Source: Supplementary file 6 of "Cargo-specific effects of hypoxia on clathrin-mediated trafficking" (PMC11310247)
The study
The authors use live cell epifluorescence microscopy and vesicle tracking in MDA-MB-231 human breast cancer cells to ask whether low oxygen (hypoxia) affects clathrin-associated trafficking, without stimulation and after giving fluorescent EGF or transferrin.

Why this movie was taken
It is the representative hypoxia (1% O2) example for EGF; a companion movie shows EGF at 21% O2. The cell stably expresses GFP-tagged clathrin heavy chain (green). Tetramethylrhodamine-labelled EGF (red) was applied on ice to hold internalization, then replaced with imaging medium; cells were returned to 37 °C at the start of imaging. Three panels show the same cell: green channel left, red channel middle, merge right, where overlap is yellow. Widefield, one frame per second, 120 frames, printed clock 0 to 119 sec. Full recordings lasted 80 min; where this excerpt falls within them is not stated. Scale bar 10 µm.

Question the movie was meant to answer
In a cell kept at 1% O2, how do the clathrin and EGF signals behave over time, in number, position, movement and overlap?

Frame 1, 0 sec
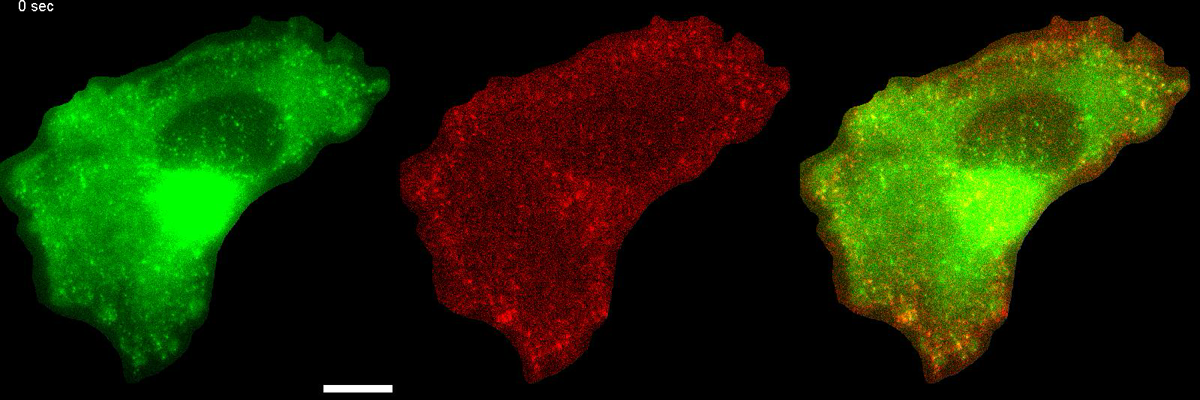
This is a clathrin trafficking system in a breast cancer cell held at 1% O2. Clathrin triskelia cycle between a cytosolic pool and coats that bend membrane into vesicles, at the plasma membrane and at the trans-Golgi network and endosomes. In other work, EGF binding activates EGFR, which gathers into clathrin-coated pits; within about a minute a pit can pinch off, shed its coat and deliver its cargo to early endosomes. Chilling let EGF bind while holding back uptake, so warming releases that step, and the experiment asks whether low oxygen alters what follows.

Here GFP-clathrin sits in many small puncta, probably coated pits and vesicles, over a cytosolic haze largely excluded from the nucleus. Puncta overlying the nucleus probably lie on membrane above or below it, since widefield collapses depth. A dense pool beside the nucleus is probably trans-Golgi and endosomal clathrin, but it is saturated, so overlap there cannot be judged. EGF is mostly fine puncta, richest along the cell margins, consistent with ligand at or just beneath the surface; some coincide with clathrin there. Fainter EGF grains near the nucleus may be early internalized cargo or surface ligand seen through the thicker cell body. One frame cannot separate pits from endosomes.

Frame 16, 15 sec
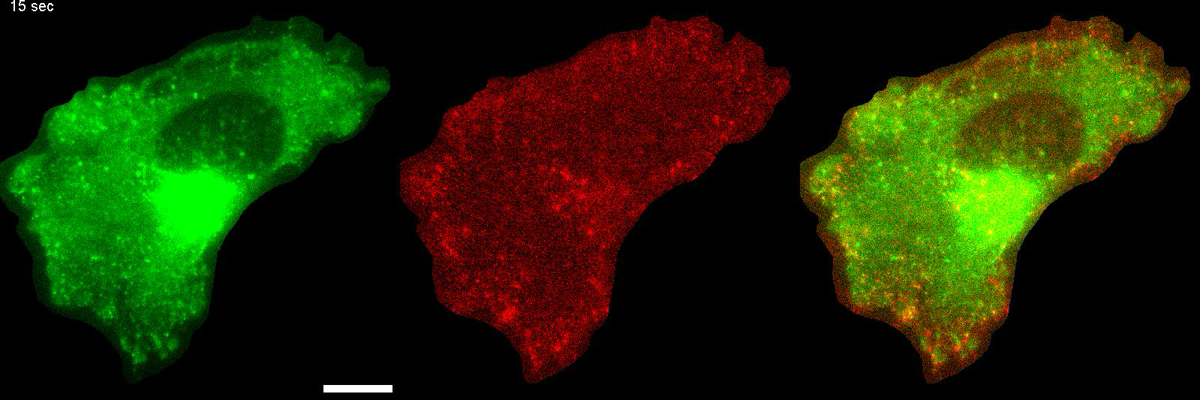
The EGF system has not measurably redistributed in these 15 seconds, although its spots look fewer and coarser, most clearly from about 8 seconds along the margins and beside the nucleus, where a loose group of EGF spots now stands out better. Coarsening would fit ligand-bound receptors gathering in pits or newly internalized cargo entering early endosomes, which tether and fuse.

A focus change is the likelier cause here. Over the same seconds, many fine clathrin puncta overlying the nucleus fade while clathrin puncta in the margins sharpen by roughly a fifth, as if the focal plane were moving from the membrane over the nucleus to another cell height, and the marginal EGF grain follows the clathrin sharpness. The share of EGF signal held in the margins stays almost the same. I therefore would not read this as pits disassembling or as a burst of uptake.

Several EGF spots, including one near the concave edge and a cluster toward the lower protrusion, stay nearly in place, so long-range inward transport is not evident. Some peripheral EGF still overlaps clathrin, and the juxtanuclear clathrin pool holds its position. Whether hypoxia matters needs the 21% O2 cell.

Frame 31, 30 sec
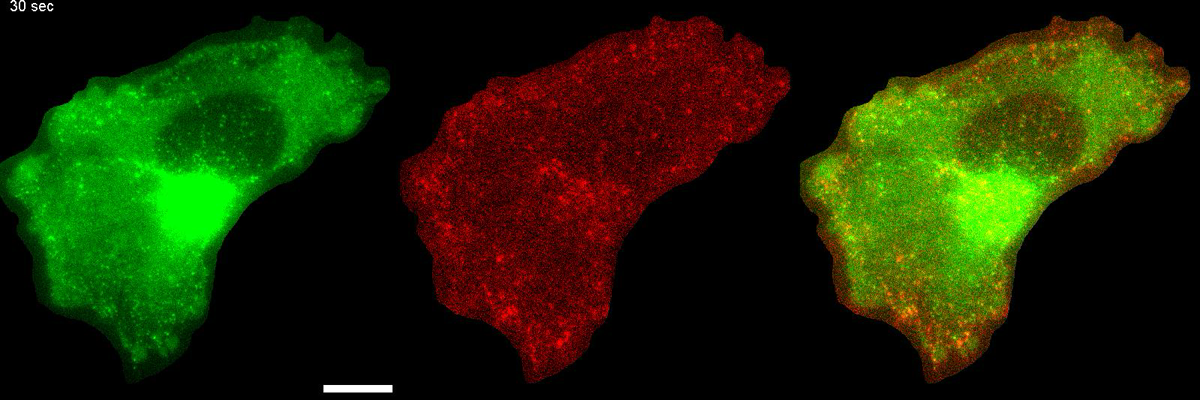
Fine clathrin puncta gradually reappear over the nucleus, while the coarse puncta in the thin margins lose contrast. Opposite changes at different cell heights are best explained by the focal plane drifting again, not by new pits assembling over the nucleus while marginal ones uncoat. This supports the earlier caution, and it also means that punctum counts cannot be compared across this interval. Some EGF spots also show over the nucleus now, probably on or near the same membrane.

More informative is what persists. The EGF group beside the nucleus keeps its arc-like arrangement along the edge of the clathrin-rich pool, and two spots near the concave edge shift only slightly before dimming at the end. Persistence for 15 seconds with little displacement suggests clustered or confined carriers, possibly early endosomes, though surface ligand is not excluded. EGF clusters remain in the lower protrusion, several with little matching clathrin. That could mean uncoated endosomes or ligand outside pits. No inward wave of EGF is evident.

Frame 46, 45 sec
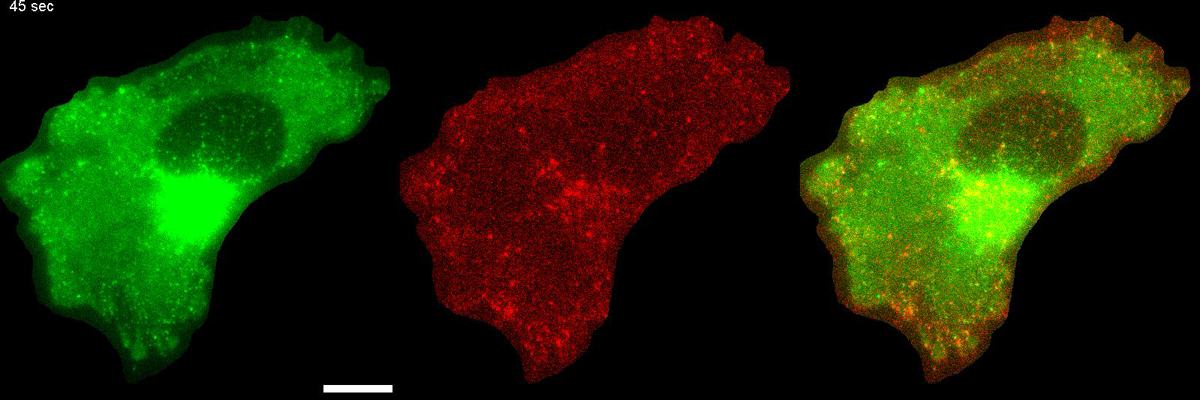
The EGF carriers beside the nucleus hold together as a persistent group, which now stands out more sharply as a chain of spots along the nuclear side of the clathrin-rich pool toward the concave edge. Their staying power makes clustered endosomes more likely than scattered surface ligand, although no marker confirms this. If they are endosomes, some uptake probably preceded this excerpt.

The sharpening is not by itself proof of growing delivery: EGF and clathrin puncta both blur near 40 seconds and return across the cell by about 42 seconds, too synchronously for uncoating and reassembly, so focus is the likelier cause. EGF signal averaged over the juxtanuclear region, which blurring affects much less, has nevertheless edged up a few percent while the margins lost a few percent, a first hint of net inward transfer.

Between this group and the lower protrusion, one EGF spot stays within about half a micrometre, as a confined carrier would. A neighbouring spot leaves its place after about 43 seconds and has moved roughly 1.4 µm toward the clathrin-rich pool by 45 seconds, probably the start of a motor-driven run. EGF in the protrusion still only partly matches clathrin, and the clathrin pool itself has not moved.

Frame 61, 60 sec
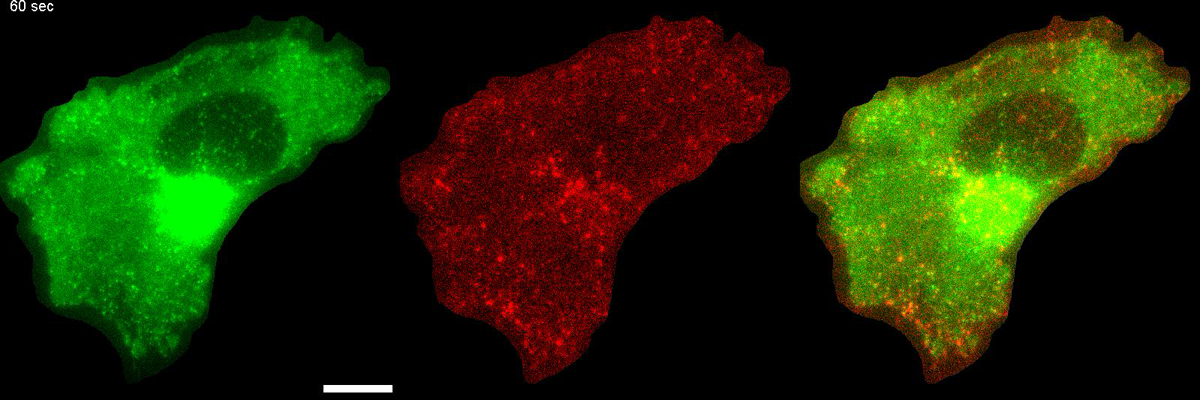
The EGF carriers now show two kinds of behaviour. The group beside the nucleus stays anchored along the clathrin-rich pool, with spots only shuffling locally, which fits tethered or clustered endosomes. Farther out, toward the lower protrusion, carriers run and reverse. The spot that set off near the end of the last interval reaches about 4 µm closer to the pool by 47 seconds, then apparently turns back and travels about 3.5 µm outward by 55 seconds, returning near its starting place and almost stopping. Its identity is least certain at 45 to 46 seconds, when it takes its largest step, but its brightness before and after matches. A second spot, nearer the protrusion, moves about 3 µm toward the pool between 50 and 55 seconds.

Runs and reversals of this kind are what endosomes carrying both dynein and kinesin do in other cells [PMC9845747], so this EGF is probably already internalized. A faint clathrin signal lies with the first carrier in many frames from 46 seconds, perhaps a clathrin patch on an endosome.

EGF signal over the pool has risen about 3 percent relative to the whole cell while the margins have lost a little, so inward transport probably exceeds outward. EGF spots look coarser at 60 seconds, but focus may contribute to that. EGF in the protrusion still only partly matches clathrin.

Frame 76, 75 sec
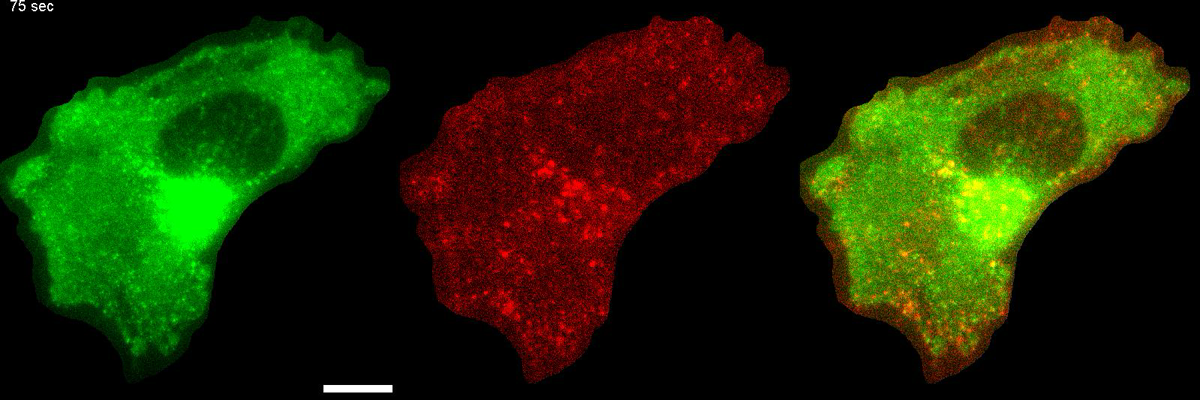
The juxtanuclear EGF carriers remain anchored while their signal gathers into coarser clumps. Loose grains at 60 seconds become two compact groups by about 70 to 75 seconds, one at the nuclear edge and one along the clathrin-rich pool, each keeping its place. Tethering or fusion of early endosomes could do this, but no individual merger can be followed. Clathrin puncta over the nucleus soften by 75 seconds, and a short row of EGF grains there dims too, so a focal shift toward the endosomes' depth probably sharpens part of it.

Focus does not explain the whole change. Relative to the whole cell, EGF signal over the pool is several percent higher than in the previous interval, while the margins are a few percent lower; focus mainly blurs signal locally and should not move it across the cell. Net delivery inward is the likelier reading, probably through many small steps rather than a visible stream.

The bright spot between this group and the protrusion first drifts slightly outward, by about 1 µm, then at about 73 seconds leaves abruptly and is already some 2 µm closer to the pool at 75 seconds. A pause followed by a burst fits a carrier re-engaging a motor, probably dynein. EGF in the protrusion also looks coarser, still with only partial clathrin overlap, as expected if some has left its coat.

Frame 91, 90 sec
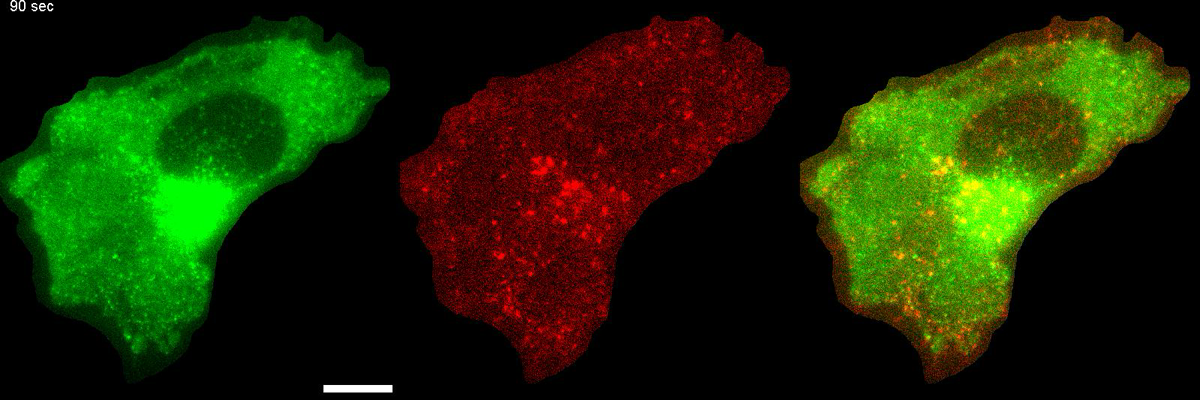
The two juxtanuclear EGF groups keep their places through another 15 seconds, so tethered or clustered endosomes remain the best guess. The group at the nuclear edge becomes a tighter, lobed clump as dimmer grains trailing from it fade by about 82 seconds. The grains could have docked or left focus, and no merger can be followed.

Between these groups and the protrusion, EGF carriers keep running and reversing. The bright carrier that had just set off inward gains another 1.4 µm toward the pool by about 78 seconds, pauses, then goes back outward about 2 µm by 86 seconds along much the same line. Shuttling on one path fits opposing motors on a single microtubule track, and this carrier makes no net inward progress. Another spot barely moves until about 85 seconds, and by 90 seconds a spot lies roughly 2 µm farther from the clathrin-rich pool, perhaps the same carrier after a brief outward step.

The compact EGF cluster near the base of the protrusion draws out into a string pointing into the cell from about 88 seconds. Softer clathrin puncta there suggest some defocus, but the cluster loses EGF signal while the cytoplasm just inside it gains some, so carriers are probably leaving it inward. The clathrin pool keeps its place.

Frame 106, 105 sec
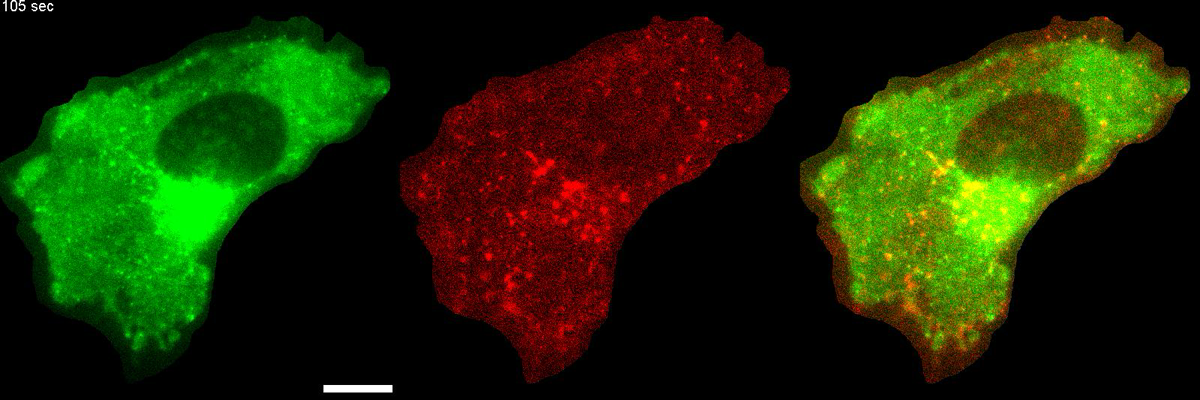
EGF carriers near the base of the protrusion are separating and moving into the cell. Their cluster, once compact, is by 105 seconds at least two bodies, one left at the original site and another about 2.5 µm farther in. This continues although clathrin puncta there have sharpened again, so the separation is not just blur. Relative to the whole cell, EGF signal has risen further over the clathrin-rich pool and fallen in the margins, so net inward transfer continues, even though a nearby carrier steps about 2 µm outward between 98 and 101 seconds.

At the nuclear edge, the lobed clump opens by about 94 seconds as a spot beside it moves off, away from the clathrin-rich pool, to lie between 2 and 3 µm from the clump. The link comes and goes: the spot stands apart near 94 and 100 seconds, and a thin bridge makes the pair look like an arm near 97 and again at 104 to 105 seconds. An endosomal tubule drawn out by motors could do this, but a separate carrier alongside fits at least as well. The neighbouring group on the pool stays anchored.

Meanwhile clathrin puncta over the nucleus fade while those in the margins and protrusion sharpen, and EGF grains stand out along the concave edge. That opposite behaviour fits focus moving toward the thin margins rather than fresh pit assembly there.

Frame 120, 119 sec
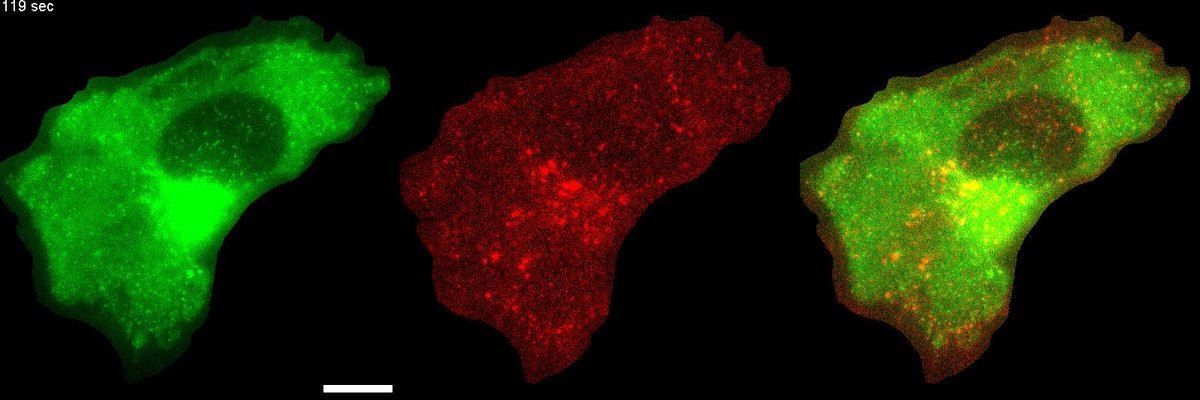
EGF carriers near the base of the protrusion continue inward: one that had separated from the cluster travels about 2 µm farther into the cell between 105 and 112 seconds and ends close beside others already there, while what remains at the original site fades. Defocus of the margins adds to that fading at the end, since marginal clathrin puncta soften as fine clathrin puncta and EGF grains reappear over the nucleus, so focus has probably drifted back toward the membrane there.

At the nuclear edge, the spot forming the tip of the arm keeps moving away from the clump, from just under 3 µm to nearly 4 µm, and no bridge remains after about 112 seconds. Because it had already stood apart earlier, a separate carrier slowly moving off is at least as likely as scission of a tubule. The brightest EGF body beside the clathrin pool barely moves, consistent with a tethered endosome cluster.

Across these two minutes at 1% O2, relative to the whole cell, EGF signal over the clathrin-rich pool rises by about a third and the margins lose roughly an eighth, without any single visible wave. Individual carriers contribute short runs in both directions, and clathrin overlap outside the saturated pool stays partial. Whether hypoxia alters this cannot be judged from one cell.

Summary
Clathrin assembles coats that pinch off vesicles at the plasma membrane and internal membranes. In other work, EGF-bound receptors enter through such pits and reach early endosomes within minutes. In this hypoxic cell, EGF begins as many fine grains richest along the margins (0 seconds), probably ligand at or near the surface. By 30 seconds carriers stand out beside the nucleus, and by 60 to 90 seconds they form compact, anchored groups, probably early endosomes. Relative to the whole cell, EGF signal over the juxtanuclear clathrin pool rises by about a third in two minutes, while the margins lose roughly an eighth. Carriers farther out run 2 to 4 µm and reverse: one apparently goes inward at 43 to 47 seconds, outward to 55, inward again at 73 to 78 and outward to 86. From about 88 seconds a marginal cluster near the base of the protrusion breaks up and carriers leave it inward. The clathrin pool, probably trans-Golgi and endosomal, stays in place, though its saturated area shrinks by about a quarter. Focus drift repeatedly alters puncta sharpness but does not explain the steady transfer of EGF signal.

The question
The movie answers this partly. EGF shifts from many, largely marginal spots to brighter, coarser, more central ones: the brightest forty lie a median 3 µm from the cell edge at the start and about 8 µm at the end. There is no single inward wave; the change is steady and fits uptake, many short runs and clustering near the pool. Juxtanuclear groups stay anchored, while followed carriers outside them alternate pauses with runs in both directions. Clathrin puncta show no interpretable change in number, because they fade and return with focus. Outside the saturated pool, about two thirds of EGF spots coincide with clathrin, against one third expected by chance, with no consistent trend; within the pool overlap cannot be judged. In the 21% O2 movie, EGF is already grouped beside the nucleus at 0 seconds and its distribution changes only slightly, so the two excerpts may show different stages of uptake. Its clathrin pool also shrinks, so that is not specific to hypoxia, and bleaching may contribute. One cell per condition cannot show an effect of hypoxia.

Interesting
First, EGF often coincides with clathrin outside the saturated core, including a faint clathrin signal with one running carrier (46 to 55 seconds). These may be sorting endosomes: in HeLa cells, ESCRT-0 recruits clathrin to EGF endosomes, where it supports sorting for degradation, and EGF meets HRS from about 2 minutes after stimulation [PMC6062606]. Confidence is low, because haze and crowding could mimic overlap. Confocal imaging with EEA1 and HRS would test it.

Second, the EGF arm at the nuclear edge (94 to 112 seconds) could be an endosomal tubule, but its tip stands apart near 94 and 100 seconds and moves steadily away, so a separate carrier fits at least as well. Confidence in a tubule is low. Faster super-resolution imaging with a retromer or sorting nexin marker could distinguish them.

Third, anchored juxtanuclear groups coexist with shuttling carriers farther out. In other cells endosomes likewise form a rather immobile perinuclear population and a mobile peripheral one [PMC9845747], and dynein drives most long inward runs of early endosomes [PMC3167862]. Confidence is high for anchoring, moderate for shuttling and low for cause. Labelling microtubules and centrosome, then blocking dynein or applying nocodazole, would test whether inward transfer stops, with stage-matched 21% O2 cells alongside.

